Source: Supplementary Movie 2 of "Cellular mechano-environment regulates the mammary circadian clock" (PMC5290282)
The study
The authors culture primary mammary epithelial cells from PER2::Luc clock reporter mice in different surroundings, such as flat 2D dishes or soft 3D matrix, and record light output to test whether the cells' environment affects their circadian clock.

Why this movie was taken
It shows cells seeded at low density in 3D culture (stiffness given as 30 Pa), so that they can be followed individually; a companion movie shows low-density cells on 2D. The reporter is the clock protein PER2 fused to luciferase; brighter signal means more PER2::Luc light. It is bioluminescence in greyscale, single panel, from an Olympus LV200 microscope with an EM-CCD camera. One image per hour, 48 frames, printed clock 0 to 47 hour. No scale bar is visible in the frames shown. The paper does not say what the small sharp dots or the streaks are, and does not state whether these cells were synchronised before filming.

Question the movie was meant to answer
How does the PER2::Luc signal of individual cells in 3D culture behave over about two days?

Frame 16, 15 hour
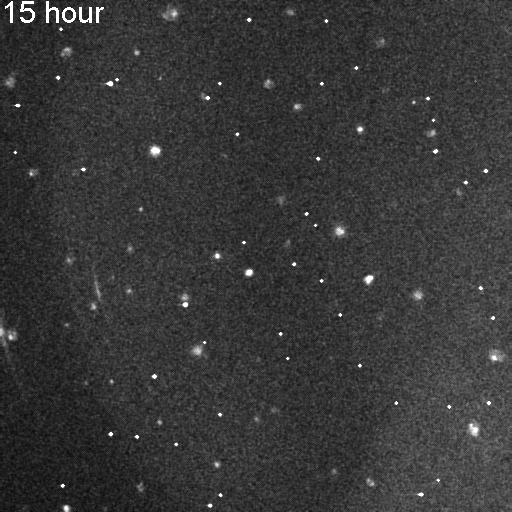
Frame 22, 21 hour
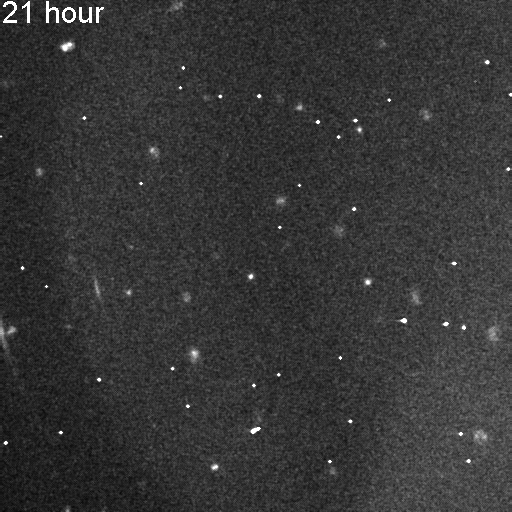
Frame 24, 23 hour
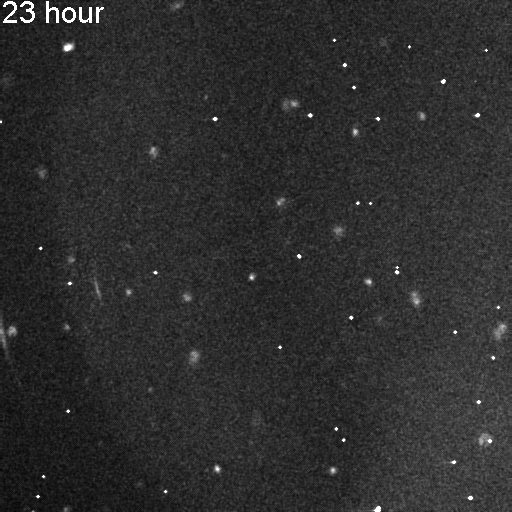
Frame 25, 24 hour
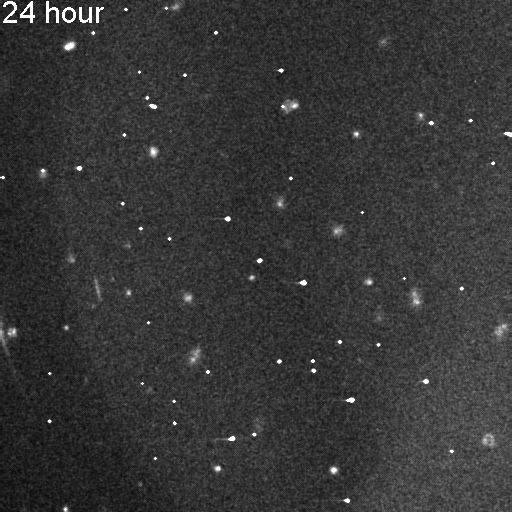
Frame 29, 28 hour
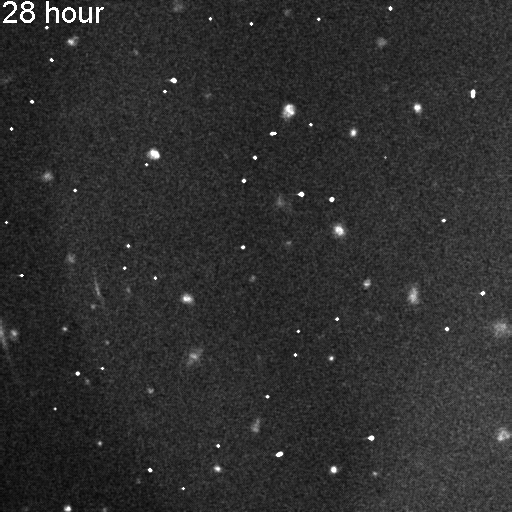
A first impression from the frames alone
One cell travels to a nearly still partner; the doublet then brightens, compacts and turns. Seen: the left member moves right and down from the first hours, with its largest shifts at about 18-23 h, while its partner barely moves. They touch at 23-24 h. The joint source brightens to 28-30 h and becomes compact; its long axis goes from nearly horizontal (23-24 h) to upright (29-31 h) to oblique (33-37 h). Established: mammary epithelial cells in 3D matrix can rotate together while building acini. Inference: this may be the earliest two-cell stage of such rotation. The brightening after contact could be ordinary clock recovery, or a contact effect on PER2 or its light.

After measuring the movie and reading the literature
Two cells meet, join and travel together
In one clear case, a glowing mammary cell in soft 3D gel closed a gap of about 60 pixels (roughly 100 µm) to a nearly still neighbour and the joined light then crept along a curve without spinning, while its clock signal recovered much as it did in most other bright cells.

This rests on one clear meeting in one movie. There are no nuclear or membrane labels and no depth information, so adhesion, cell number and cause are untested.

What is seen is solid. Two glowing mammary cells in soft 3D culture begin about 60 pixels apart. One moves almost continuously for 22 hours; its partner shifts 1.3 pixels net. They touch at 23-24 h, field drift never exceeding 0.7 pixel. The mover is exceptional: it travels about 44 pixels, while none of 32 other bright tracks reaches 30. Afterwards the partner's old position is as dark as empty gel. That favours both leaving together, though loss or dimming of one cell is not excluded.

The readings attached to it fare less well. The brightening looks like the ordinary second day of the clock. The still cell had already more than doubled its light before contact. Of 19 bright tracks clear of the edges and printed clock, 17 show a second rise, and 8 match or exceed the pair's relative recovery; 2 hardly recover. The paper's own curves in Fig 6a show the same recovery. The pair sits in the upper half, and saturation makes its peak a lower bound, so a small contact effect stays open.

Nor does the pair keep spinning. Its axis swings from near horizontal to upright by 30 h, but the first part is poorly fixed because one lobe carries most of the light. From 30 to 35 h two lobes do turn about 76 degrees, opposite to the first swing, and then stop near 45-55 degrees. The turn occurs while the pair travels fastest along a curving path, so I infer that it is mostly steering, at little better than even odds. Time-shifted pairings of axis and direction match almost as well. In an unselected check, 9 of 10 moving sources had axes closer to their path than chance, but flicker along an elongated source biases that test; among the 4 that truly travelled, all 4 agree. I had no positive control for rotation.

The paper prints the pair before and after in Fig 6a without comment. Neither other movie can test it. Earlier work mentions motility, merging and rotation of breast cells in matrix, while a non-tumorigenic human line mostly stayed in place. What is left as new is a single meeting timed hour by hour with the clock signal visible. To decide more, one would image nuclei and E-cadherin in three dimensions through many approaches.

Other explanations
1) Early coherent rotation of a two-cell acinus, about 15%. For: two lobes turn about 76° one way over 30-35 h (1 of 1 pair), so dimming of fixed lobes does not explain that part. Against: the axis first went the other way, reversed, then stopped near 45-55°. Not persistent. 
2) Lobe brightness changes rather than turning: about 60% for 25-29 h only; unlikely for 31-35 h, when lobes are near equal. 
3) Contact raises PER2 or its light: about 8%. Against: R rose first; timing and amplitude lie within other tracks' range. Saturation, the pair's upper-half amplitude and n=1 leave a small effect open. 
4) Projection overlap at different depths: about 12%. For: single plane, L diffuse at 17-22 h. Against: joint travel for over 12 h and an empty R site. 
5) One cell is lost or dims, and the later lobes are one elongated or dividing cell: about 15%. For: another source becomes two-lobed at 23-36 h without a visible meeting. No marker settles it. 
6) Stage drift, cosmic rays or repeated frames: excluded (drift at most 0.7 px, no identical neighbouring frames). 
7) Attraction towards R rather than chance: cannot tell from one clear pair. 
(Rivals 1, 2, 4 and 5 concern different steps and overlap, so they do not sum to 100%.)

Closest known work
Nearest opened: PMC3972096. MCF10A single cells in collagen/Matrigel move along earlier protrusions; it mentions rotational movement during acinus formation and merging of epithelial structures over time. Left as new: one time-resolved meeting of two individual primary mouse cells, within a day, with the clock signal read in the same cells. 
PMC4366230 (opened): over 90% of non-tumorigenic MCF-10A cells in 3D Matrigel multiply in place and their aggregates do not coalesce even in contact, unlike tumorigenic cells. Differs: human line, aggregates, days. 
PMC5290282 (source, opened): same field and rhythm, no movement analysis. 
PMC3911982 (opened): PER2::LUC hepatocytes show only weak local coupling, in dense culture. 
PMC4686989 (opened): model of coherent rotation citing mammary acini (Tanner 2012, Wang 2013). Tanner 2012 (PMC3277511) was not available, so its two-cell content is unchecked. 
PMC8700272 (abstract only): leader-trailer migrating cell pairs in Ciona.

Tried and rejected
Persistent turning: unwrapped axis goes 9 to 100 to 27 to 58 to -2°. Axis-motion test with time-shift null: not significant; the unselected version, 9 of 10 below 45°, is biased by lobe flicker. Hand-picked controls are no longer relied on. Texture rotation of four Movie 1 acini as a positive control: cumulative net -51 to +87° over 71 h with mixed signs; inconclusive, so I have no positive control for rotation. Movie 1 strips were off-centre for two structures and not used. Automatic tracks were not all hand-checked and some weak ones jump to neighbours; the clock control was therefore repeated on 19 tracks clear of edges and label. Clock control against: 2 of 19 hardly recover. Attraction not testable.

